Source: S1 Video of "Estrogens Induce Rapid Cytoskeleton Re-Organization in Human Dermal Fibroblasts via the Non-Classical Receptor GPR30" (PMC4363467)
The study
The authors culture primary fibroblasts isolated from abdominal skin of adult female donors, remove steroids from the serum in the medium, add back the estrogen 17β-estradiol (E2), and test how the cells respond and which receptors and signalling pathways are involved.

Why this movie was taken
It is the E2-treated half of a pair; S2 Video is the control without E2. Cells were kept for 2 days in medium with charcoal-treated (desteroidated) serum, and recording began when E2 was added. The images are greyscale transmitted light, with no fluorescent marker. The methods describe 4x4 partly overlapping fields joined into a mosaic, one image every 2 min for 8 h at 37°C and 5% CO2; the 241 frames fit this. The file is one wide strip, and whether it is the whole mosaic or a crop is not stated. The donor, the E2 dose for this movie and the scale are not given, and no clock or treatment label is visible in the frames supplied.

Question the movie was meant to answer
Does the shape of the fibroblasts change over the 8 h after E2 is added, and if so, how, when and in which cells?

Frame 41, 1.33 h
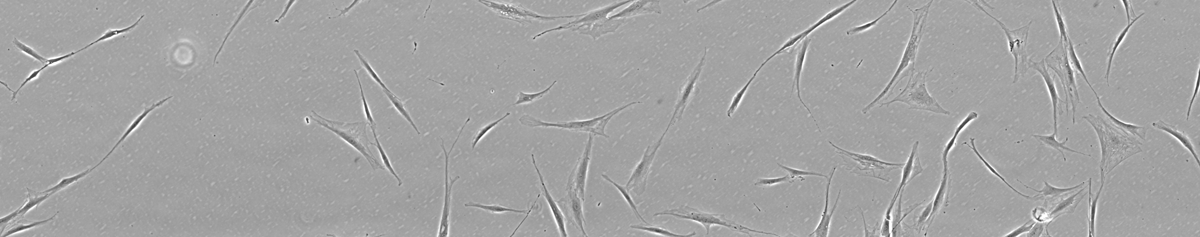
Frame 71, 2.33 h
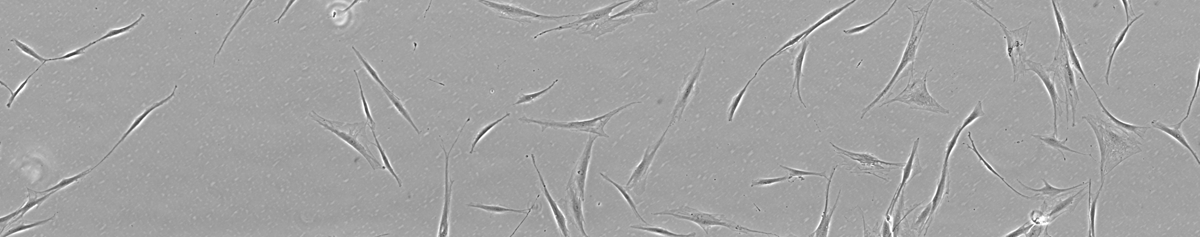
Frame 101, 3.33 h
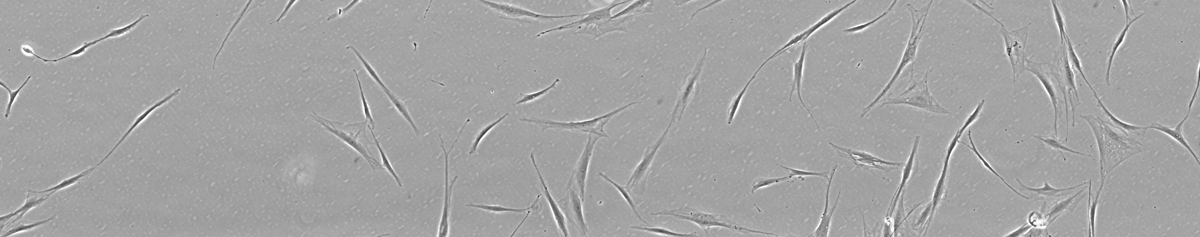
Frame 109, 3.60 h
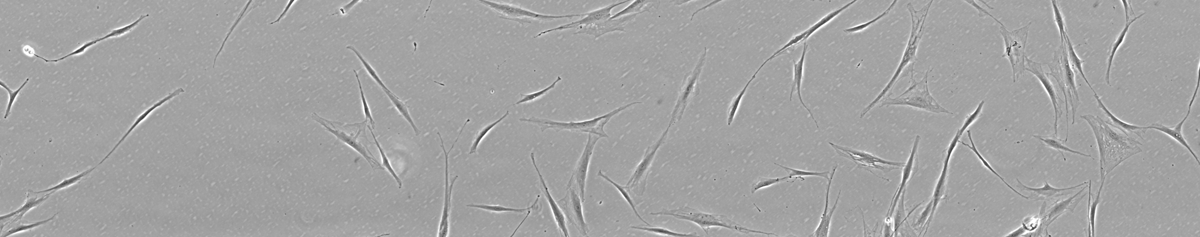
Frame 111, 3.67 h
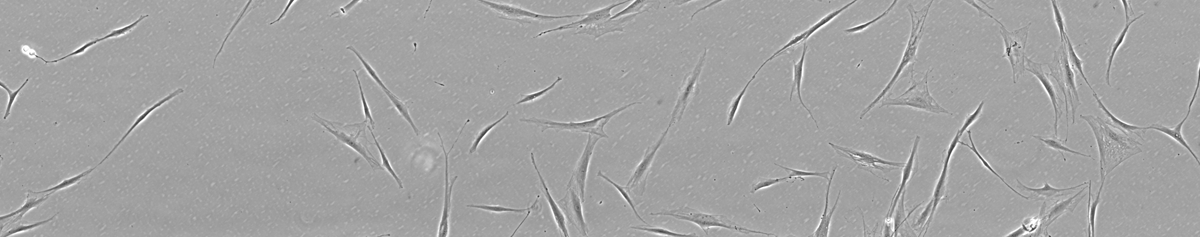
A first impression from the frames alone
The daughter facing a neighbour respreads first in all three chain divisions. Seen: near 0.90 h the inner daughter is already irregular and dark along the neighbours while the outer is a bright ball. At 3.87 h the inner daughter is elongated while the outer is still compact. At 6.83 h the inner daughter is flat along its neighbour while the outer is a ball. The denser-region cell that lost both long processes gives two daughters that stay compact together from about 6.9 to 7.57 h. Established: retained fibres and adhesions can guide respreading after mitosis. Inference: a retained tether or the neighbour's surface gives one sister ready-made anchorage, so sisters that otherwise match leave mitosis with different shape and timing.

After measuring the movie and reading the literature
Inner daughters respread first, but not always
In two clear and one unclear division of skin fibroblasts in one chain, the daughter facing a neighbour flattened 4 to 10 minutes before its sister, but in the only other division tethered to a neighbour it did not, so the rule fails in the one independent case and the cause is untested.

The rule as first stated, that the daughter facing a neighbour respreads first, fails in the one independent case available. No test of cause was possible: no tether was cut, no adhesion marker was imaged, and the control film has no scorable tethered division.

What is seen. Four divisions in the E2 film keep a link to a neighbour; three are in one chain at far left. In the first, the inner daughter darkens and runs up its thread while the outer remains a ball, leading by about 8-10 min. In the second, the inner daughter draws out along its tether 4-8 min earlier, but a brightness measure and the near-complete stage are tied. These two orders survive jittered axes, widths and thresholds in 92-100% of runs. In the third, the outer ball lasts to about 6.9 h, but the inner daughter lies against a dark neighbour and my measure scores it dark before cleavage, so it rests on the eye alone. So the inner daughter leads in two measured cases and one unmeasured case out of four.

The fourth was not listed. A metaphase cell in the denser region holds a long tether to a neighbour and a short free stub. Its stub-side daughter flattens first, or they tie; the tethered one leads in about 1% of jittered runs. Process extension is about simultaneous, and one measure, the halo edge, favours the tether side. A fifth cell, with no long process left, gives sisters differing by 2-10 min; they are irregular by about 7.2 h, not compact to 7.57 h. Differences of this size therefore occur without tethers, and chance remains a serious rival.

What is inferred. In the chain the outer process is withdrawn before cleavage while the inner link persists. Respreading along surviving processes would give a leader when one side keeps its link, and no neighbour-side lead when both do. This was proposed after seeing the fourth case, and tether and neighbour cannot be separated in the chain.

The source paper uses the films for interphase shape and nowhere compares sisters. The nearest work opened, PMC7614879, describes respreading along retraction fibres and asymmetric sister respreading in Ras-expressing epithelial cells; PMC7619237 covers protrusions kept through division. What is left is a small candidate rule in a few fibroblasts. Scoring process retention and neighbour contact separately in many divisions would decide it.

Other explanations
Chance/ordinary sister variation (about 30%): three of three on one side is 1 in 8 under a coin flip, events share one chain, only two are measurable, and overall it is at most 3 of 4; untethered div 5 shows lags of similar size. Against: lags in div 1 and 2 survive jitter. 
Neighbour surface or contact as anchor (about 12%): for, the chain inner daughters face a neighbour and div 3's lies along it; against, div 4's neighbour-tethered daughter is not first, and in div 2 the contact point opens at about f119-121 while elongation goes on. In all three chain cases tether and neighbour are inseparable. 
Optical mixing of tether/neighbour and halo (about 8% for the whole; likely for the div 3 measure): baseline dark fraction 0.28-0.40 in div 1 and 0.6-0.9 in div 3 before respreading; does not explain the visible elongation in div 1 and 2. 
E2 effect: untested, no comparable control division.

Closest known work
Nearest: PMC7614879 (opened). Same: daughters respread along retraction fibres into the mother's footprint, and sister-asymmetric respreading is measured (area ratio >=2 in 37% of Ras-V12 divisions; <2 in 97.5% of control). Differs: MCF10A epithelial cells; the passages I read do not score which sister keeps a process or faces a neighbour. Left as new: only a candidate link between which side keeps a process and which sister leads, in a few fibroblasts. 
PMC7619237 (opened): protrusions kept through mitosis give asymmetric daughters in endothelial and other mesenchymal-like cells; those cells evade rounding and size/fate is read. 
PMC10104879 (opened): mitotic cells strengthen adhesion to neighbours; no sister timing in the passages read. 
PMC4931277 (opened): mother shape biases fate after rounding, without retraction fibres. 
PMC4910015, PMC7521479 (abstracts only): retraction fibres or shape and spindle orientation.

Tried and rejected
Disk brightness per daughter: div 2 tied. Axis kymographs and halo extent: div 3 inner side swamped by the neighbour; div 4 halo edge favours the tether side, opposite to coverage. Dark coverage at three thresholds: div 1 and 2 inner first except div 2 tied at some levels (>=75% and >=95%); div 4 reversed or tied. At threshold -25 the div 1 inner score is already >=50% at f20, before cleavage, from the tether, so low thresholds overstate the lead. Jitter over 200 runs: order stable in div 1, 2 and 4; a minority of div 1 and 2 runs reverse (6-7% at >=75%); div 3 numbers (13-14 frames) discarded as invalid. Exposure jumps are global and were removed by median subtraction. Axes were first placed by eye; frames are 2 min apart and daughters about 10 px, so error is 1-2 frames. Cutting the tether, adhesion imaging and a larger set cannot be done here.

